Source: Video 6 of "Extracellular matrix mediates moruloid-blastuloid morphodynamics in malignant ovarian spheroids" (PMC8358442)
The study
The authors grow human ovarian cancer cells in suspension on non-adhesive dishes, where they form multicellular clusters called spheroids, and test what extracellular matrix does in their organization. They call young clusters (1-2 days) moruloid: solid, with a grape-like outline. They call mature ones (about 7 days) blastuloid: with a compacted surface and a central cavity (lumen).

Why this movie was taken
It is a matrix-digestion experiment. Mature blastuloid OVCAR3 spheroids, placed on noble agar in defined medium, are filmed after collagenase IV is added; this enzyme digests collagen IV, a basement membrane component. Imaging is bright-field, in greyscale, with no fluorescent marker. There is one panel and no untreated control in view. The methods give 15 min intervals for 48 h, and the matching figure shows stills at 0, 16 and 48 h, but the file has only 90 frames, so the frame interval is uncertain. No clock or scale bar is visible in the first and last frames.

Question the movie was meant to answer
Does exposure to collagenase IV affect the form of mature spheroids, and if so how and over what time course?

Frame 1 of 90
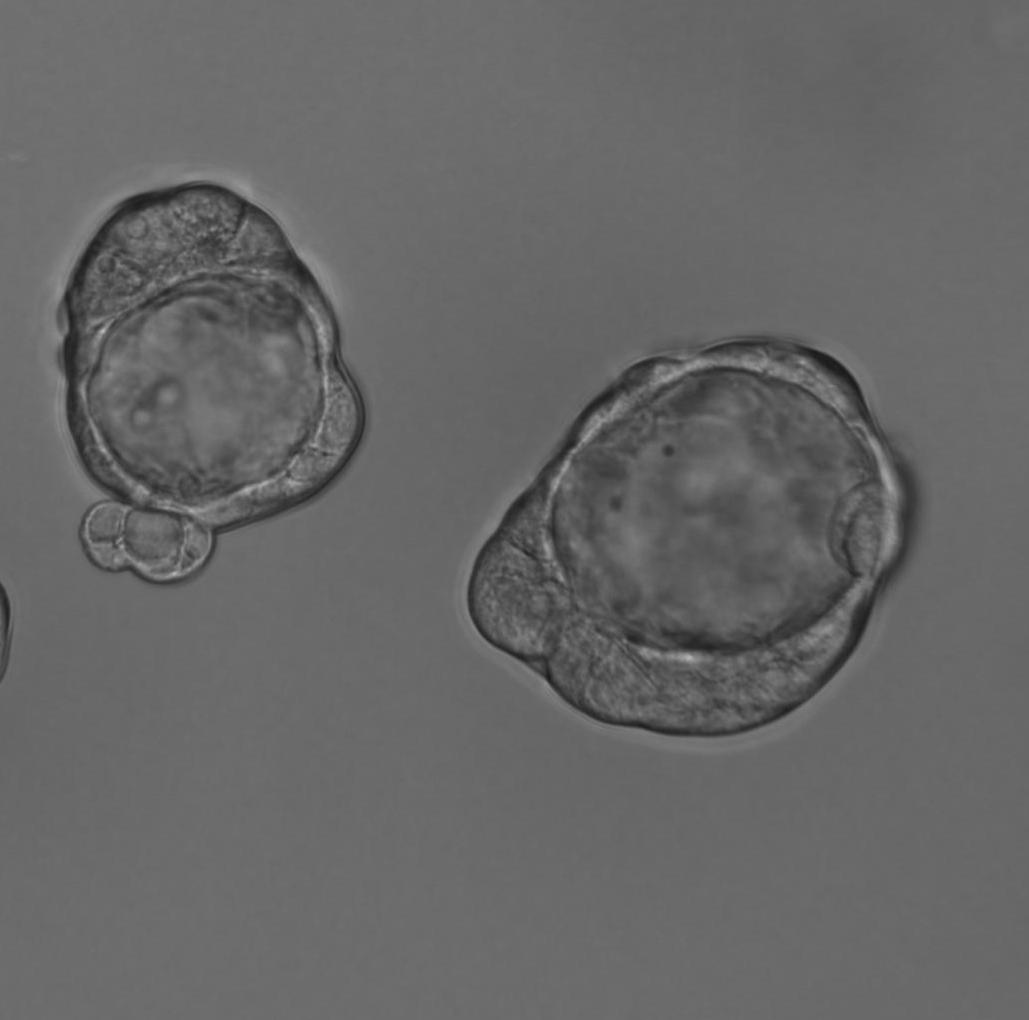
Two mature OVCAR3 blastuloids are at work as fluid-filled epithelial shells, each with cells sealed around one large lumen. In other epithelial cysts, cells pump ions into the cavity and water follows, while tight junctions hold the fluid in; the resulting pressure is borne by cell-cell adhesion, cortical actomyosin and a basement membrane on the outer, basal face. A collagen IV network there is probably part of what keeps these surfaces compact, though bright-field shows no matrix directly. Collagenase IV tests this: if the coat holds the shell's shape, digesting it should let cells round up, bulge or lose the lumen, whereas junctions alone might preserve it.

For now the architecture is intact. Both lumens are wide and rounded, so the walls are holding fluid, and the outer cells are flattened into a mostly smooth contour with few visible cell borders. The wall is uneven, stretched thin on some sides and thickened into multicellular mounds on others, and in the larger spheroid a dome, probably one or a few cells, projects into the lumen. A small cluster with vesicle-like compartments adheres to the smaller spheroid. No dispersal is visible, so this serves as the baseline, although the exact delay since enzyme addition is unknown.

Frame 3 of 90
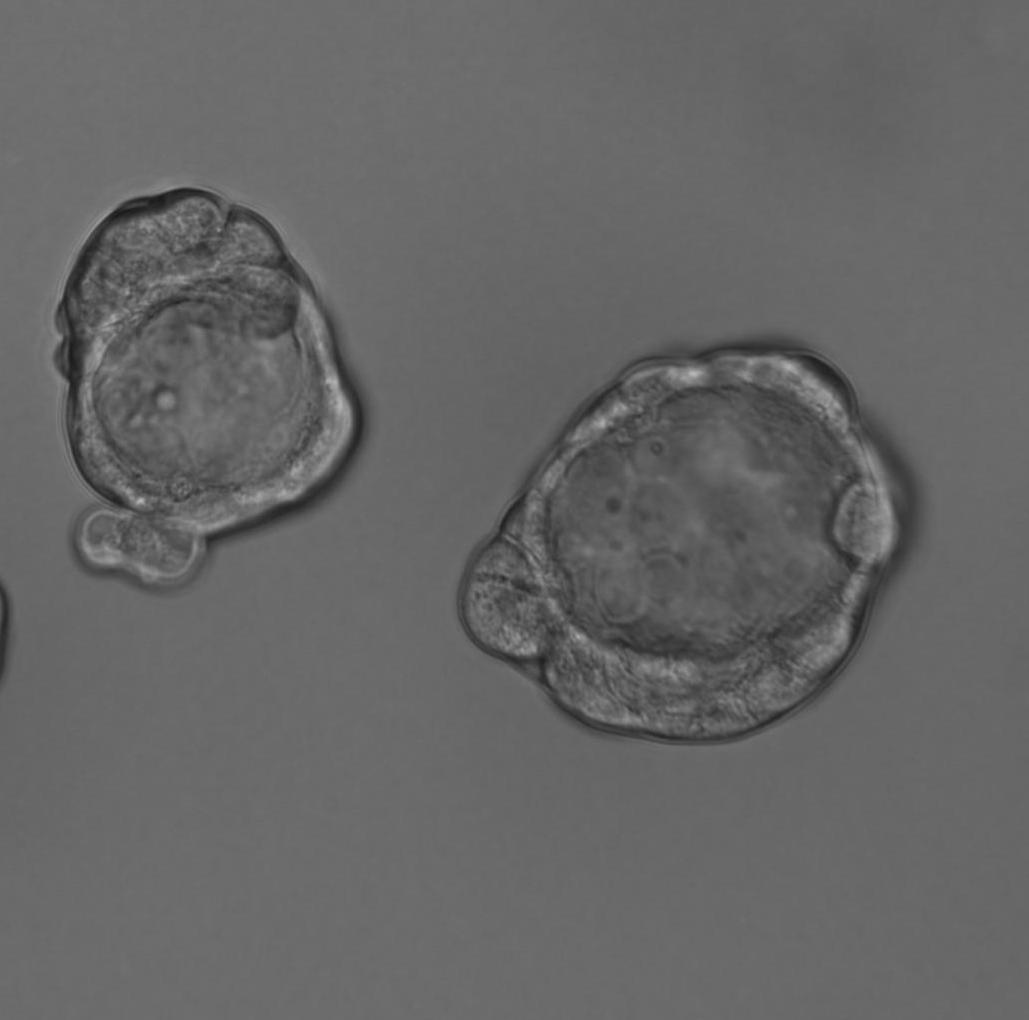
Both shells stay sealed around their lumens, and loosening has at most just begun. In the smaller spheroid, a surface notch now marks a border between two cells of the thick mound, and a rounded mass stands out beneath it against the lumen. In the larger one, the side mound is more distinct from its neighbours, and shallow notches separate bulges along the thin wall. If collagenase is loosening a basal collagen IV coat, cells would lose some of the restraint that flattens them, letting cortical tension round them. But the mound border and the mass were already faintly there at the start, and most of the change comes with a focal shift in the first frame step, so true rounding is not yet established.

The lumens look slightly smaller and the walls thicker with almost no change in overall size, which would fit cells thickening inward, but the same focal shift, which blurs the attached cluster and lumen rims, could produce it. No cells have dispersed, so cell–cell adhesion holds.

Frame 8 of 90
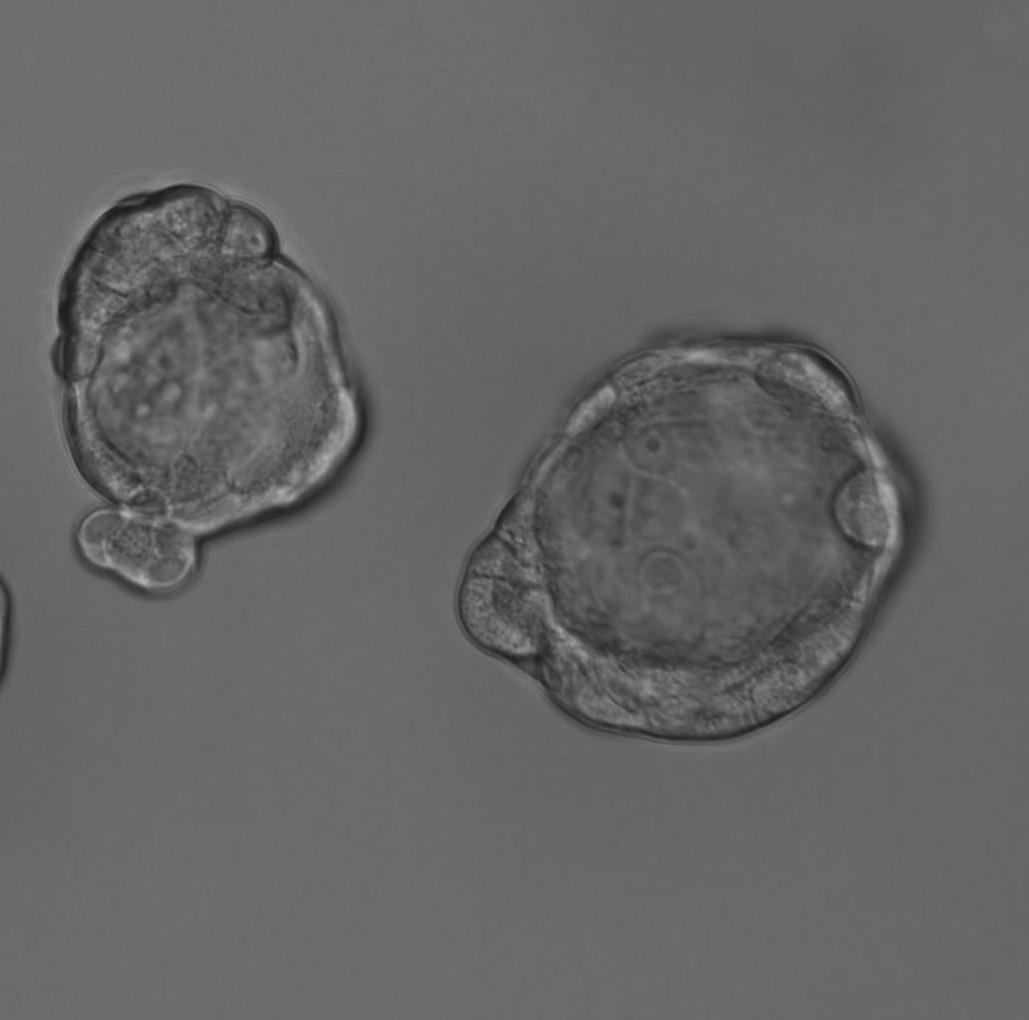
Both shells keep filling slowly, but they now differ at the surface: the smaller one loosens while the larger one stays smooth. In the smaller spheroid the outline grows about 3%, the mound cell beside the earlier cleft rounds into a distinct knob, borders between neighbours show more clearly, and the lumen edge becomes less regular. That fits cells losing lateral contact and basal restraint, as expected if collagenase is weakening a collagen IV coat, though a division or ordinary rearrangement could also round up one cell.

In the larger spheroid the outline grows about 4–5%, the lumen widens gradually, the upper wall thins and its shallow notches flatten, so the earlier apparent lumen shrinkage was not a lasting trend. Continued fluid secretion probably stretches both walls, which requires intact junctions; a more compliant coat could assist. The inward dome remains anchored and looks rounder. Fine cell outlines across the lumen may reflect a focus change. No cells have dispersed.

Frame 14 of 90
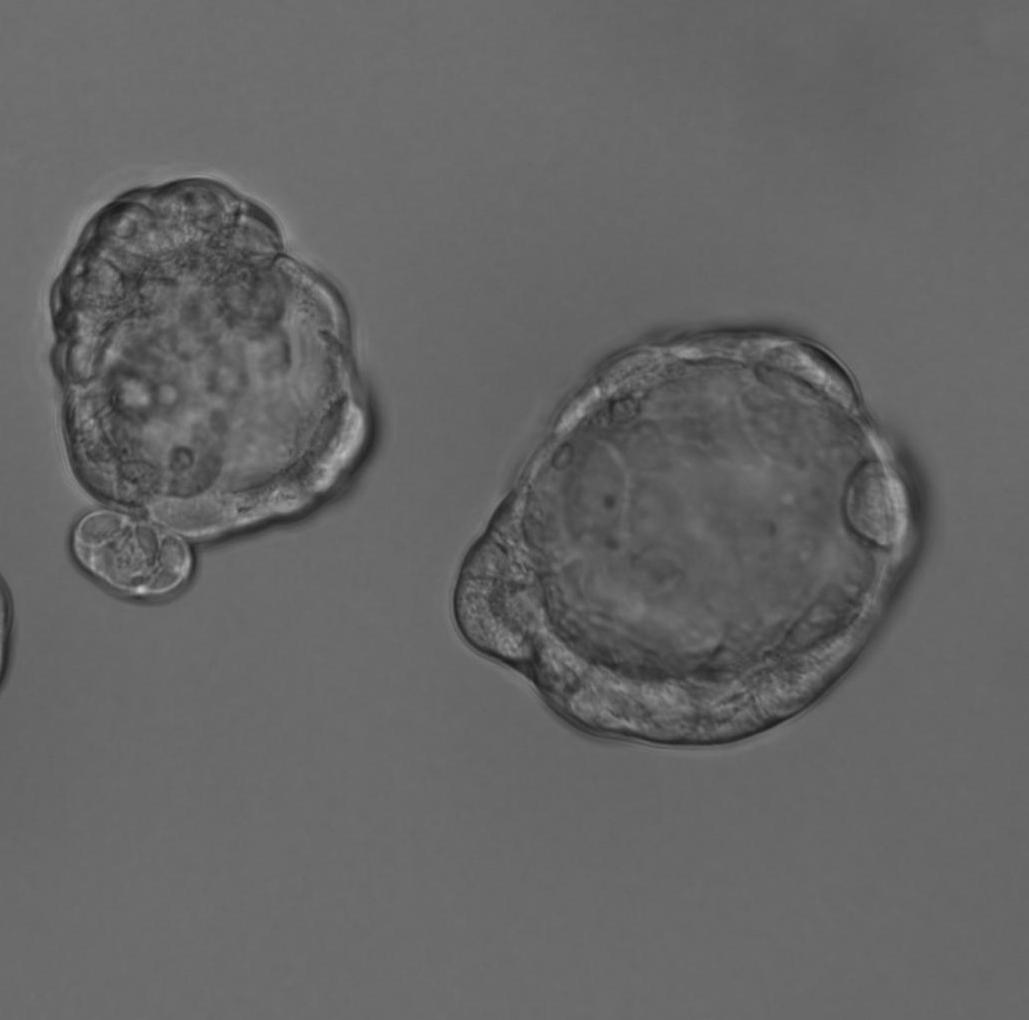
The smaller shell is losing its compacted surface cell by cell while it goes on inflating. Its outline grows about 7–8%, mostly as the thin wall is pushed outward, so its junctions still hold fluid. Meanwhile cells over the thick mound round up in succession, and scalloped bulges extend down the adjoining flank; the earlier knob broadens into this row of bulges instead of detaching, so it was not the start of shedding. Rounding during inflation cannot be recoil from lost pressure. It fits weakened basal restraint, with cortical tension shaping each cell while cell–cell adhesion keeps them together, though without an untreated spheroid in view the cause remains an inference. The lumen border by the mound is more ragged. A rounded mass with a vesicle-like center becomes distinct near the opposite wall early on and stays there; it may be a wall cell bulging inward or one merely coming into focus.

The larger shell expands by about 4–5% and remains smooth and sealed, its inward dome moving outward with the wall. The two shells may differ in coat thickness, enzyme access or wall tension.

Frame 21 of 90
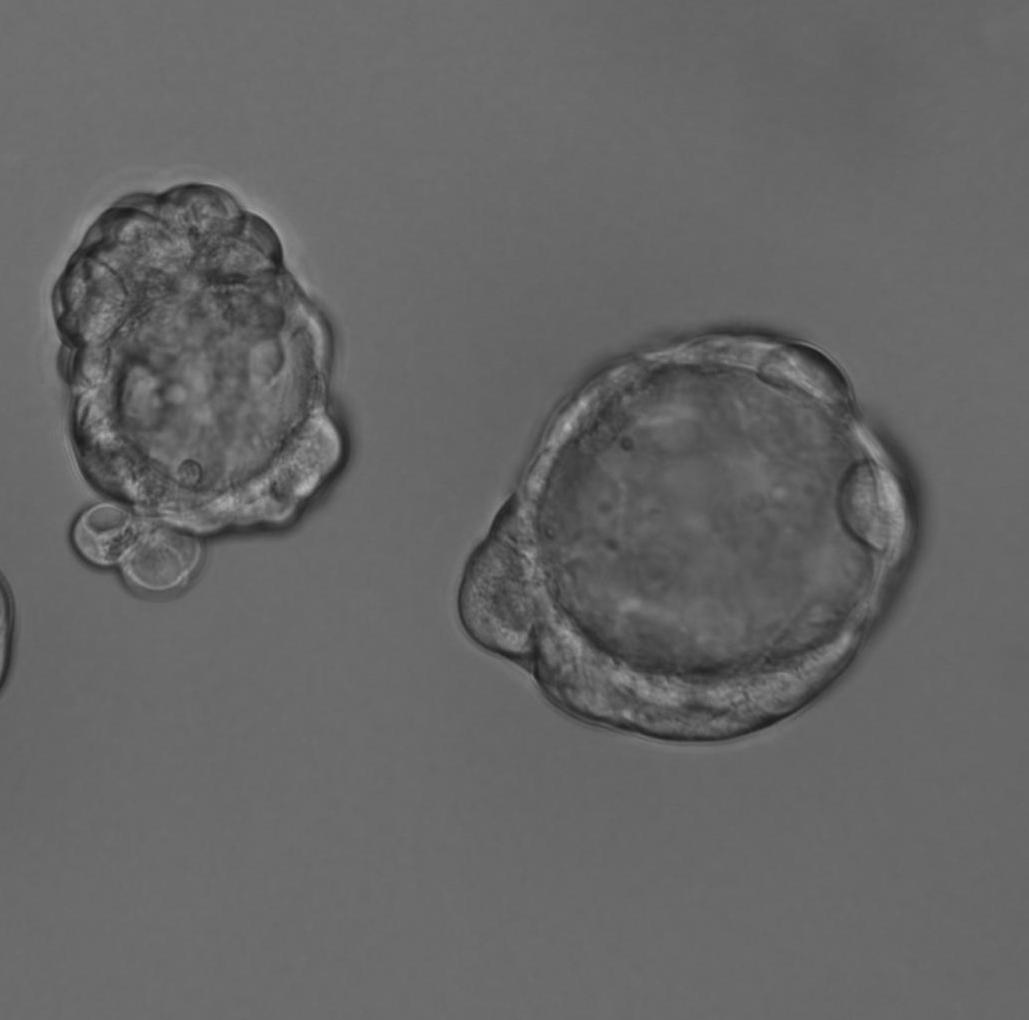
The smaller shell suddenly loses part of its lumen volume, probably because fluid escapes through loosened cell contacts. Both shells first go on inflating by about 2%, while cells along the smaller one's opposite wall slowly thicken. Then, within one frame step, its outline shrinks about 10%, the cavity narrows, the wall thickens all round, and cells on both flanks bulge outward. Such speed suggests elastic recoil as pressure drops: the stretched cells shorten and round up. In separate work on OVCAR3 blastuloids without collagenase, lumens also collapse sharply and recover, and dye trapped in the lumen is lost during collapse (PMC12590526), so leakage need not depend on the enzyme. No rupture site is visible here. A lumen remains and the cells stay attached, so adhesion outlasts the compact surface.

The larger shell shrinks about 5% in that same step, with a thicker upper wall and a more rounded side mound, though it stays smooth and sealed. Because both respond together, a shared disturbance or a gap in the recording is possible as well as a local leak or contraction. The vesicle-like ring remains after the mass around it fades, so it is probably a separate small body. The attached cluster rounds into two lobes.

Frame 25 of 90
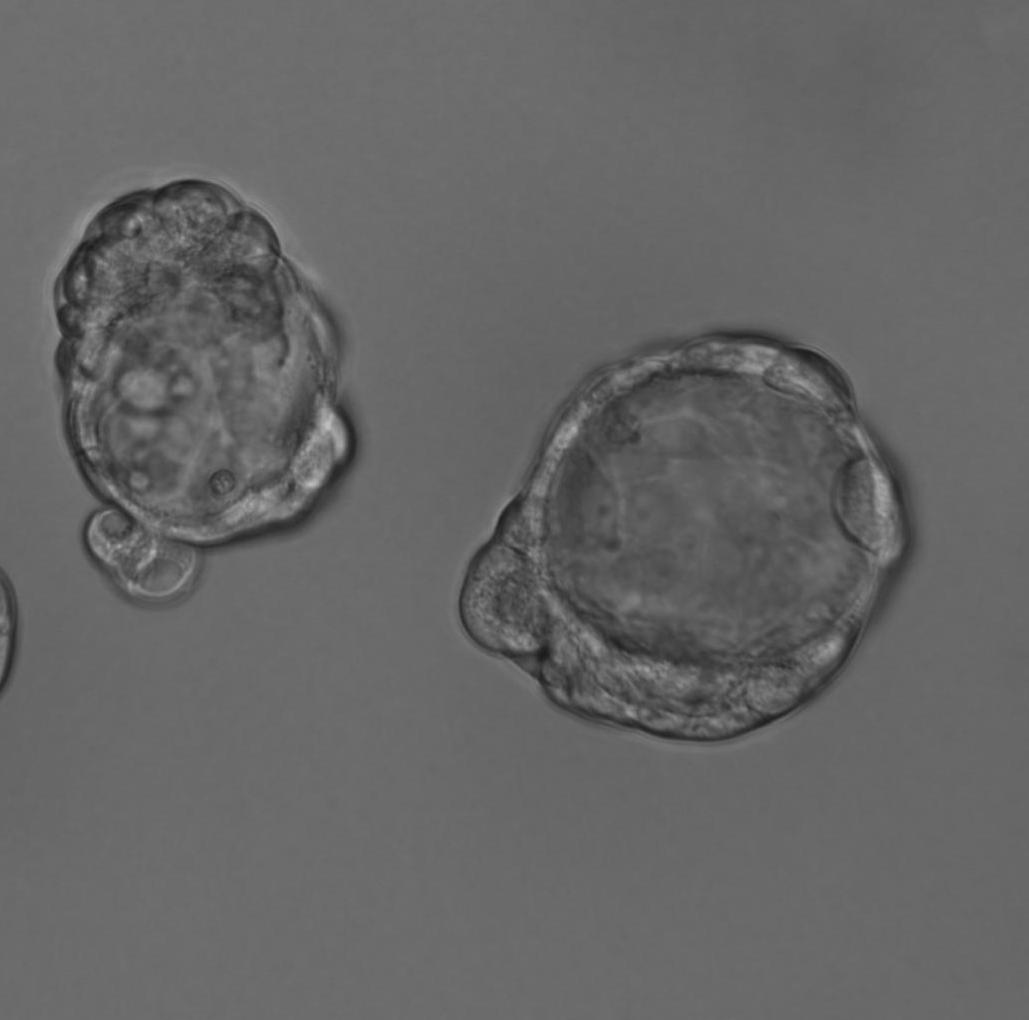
The smaller shell begins to refill and restretch its wall after the sudden shrinkage, so its epithelium can still hold fluid. Over successive frames its lumen widens, the wall opposite the mound thins and the flank bulges flatten, although the outline has so far regained only about a quarter of what it lost. This supports a transient leak that resealed, with ion and water transport probably restoring pressure, though relaxation after a contraction would look similar. Mound cells remain scalloped, so the recovery is mechanical and regional rather than a return to full compaction. Some of the earlier flank bulging therefore reflected lost wall tension, not necessarily matrix loss. The small ring shifts along the lumen and a second appears nearby, perhaps shed bodies or vesicles.

The larger shell loses more volume, mostly in one frame step near the end, when its outline draws in another 4–5%, its lumen narrows and the upper and lower walls thicken inward. The smaller shell keeps growing through that step, so this drop is local, probably a small leak or a contraction that eases wall stretch. Both shells remain cohesive, with no dispersal.

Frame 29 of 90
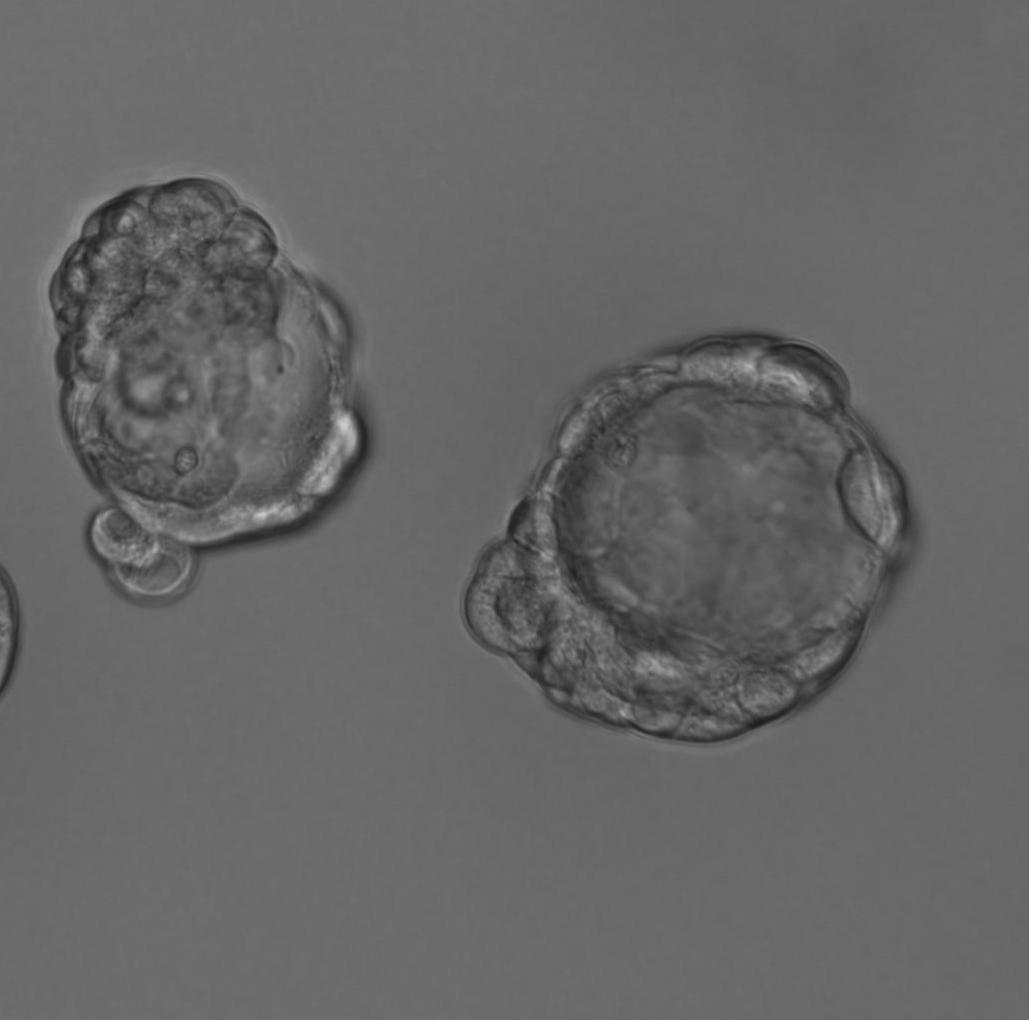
The larger shell now begins to lose its compacted surface, having kept it longer than its neighbour. Its lumen narrows steadily, then more clearly in the last frame step, while the upper wall thickens and breaks into separate bulges with notches between them. A rounded cell also becomes distinct in the lower wall. Because the outline shrinks only about 2%, much less than the lumen, the cells are probably shortening and thickening inward as stretch eases. Weakened basal restraint could add to this, but slow fluid loss or contraction alone might suffice, and this shell has re-smoothed before. The lumen remains closed to view and no cells detach.

The smaller shell keeps refilling, its outline growing about 4%, so its barrier still works even as mound cells become more individually outlined. A smooth-edged mass reappears inside the wall opposite the mound, with the vesicle-like ring at its border; this weakens my earlier reading of the ring as a separate body, since both may belong to a wall cell moving through focus.

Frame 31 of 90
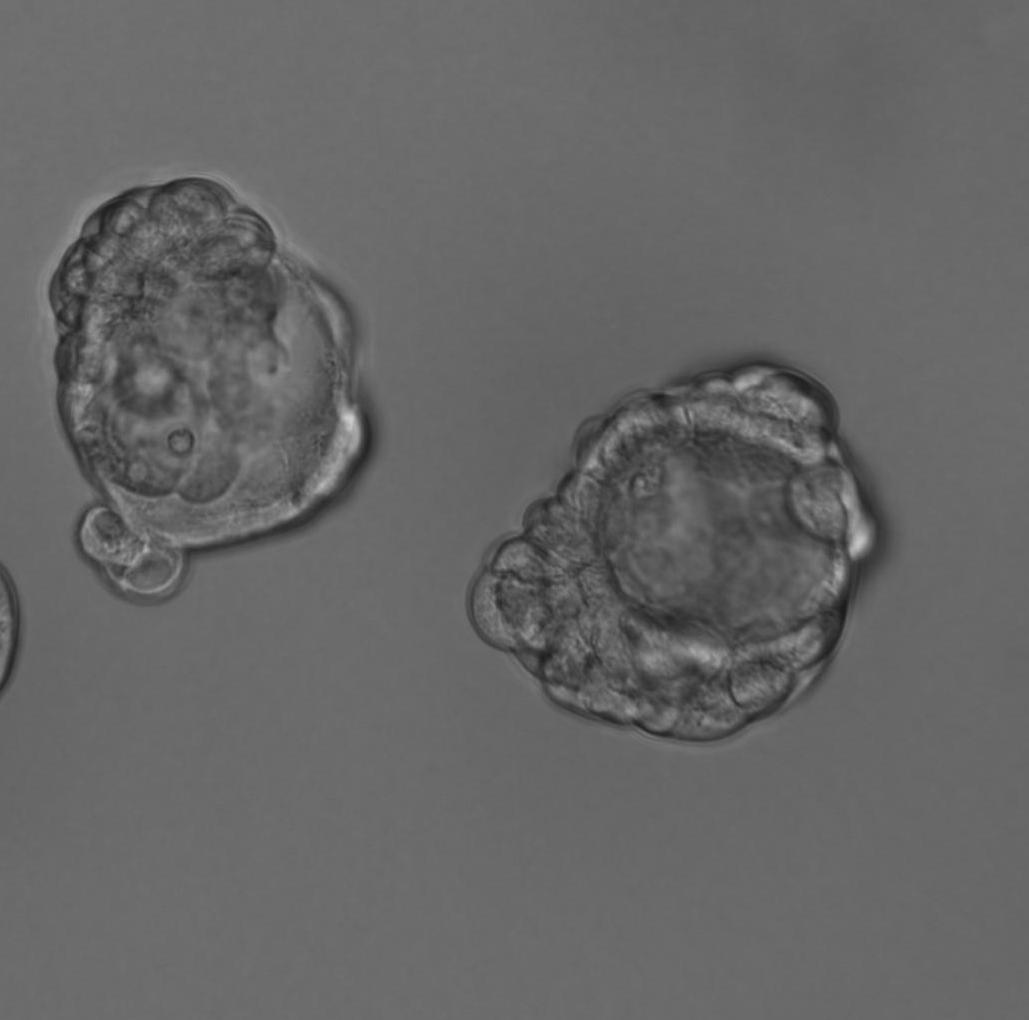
The larger shell now abruptly loses lumen volume, as its neighbour did earlier, probably through a brief leak across its cell junctions. Its wall beside the side mound first thickens modestly; then, within one frame step, the lumen loses roughly a third or more of its cross-section and the outer contour draws in, mostly on the upper and far sides. Wall cells shorten and bulge into scallops, and the flattened inward dome rounds up, as expected when pressure stops stretching the epithelium. The smaller shell barely changes size in that step, which argues against a recording gap or a shared medium change, though local contraction could still expel fluid. No rupture is visible, and a lumen and cell attachments persist.

Much of this new bulging may therefore be recoil rather than direct matrix loss; refilling would show whether compaction returns. In the smaller shell, the mass near the wall opposite the mound separates into two lobes, probably neighbouring cells rounding inward.

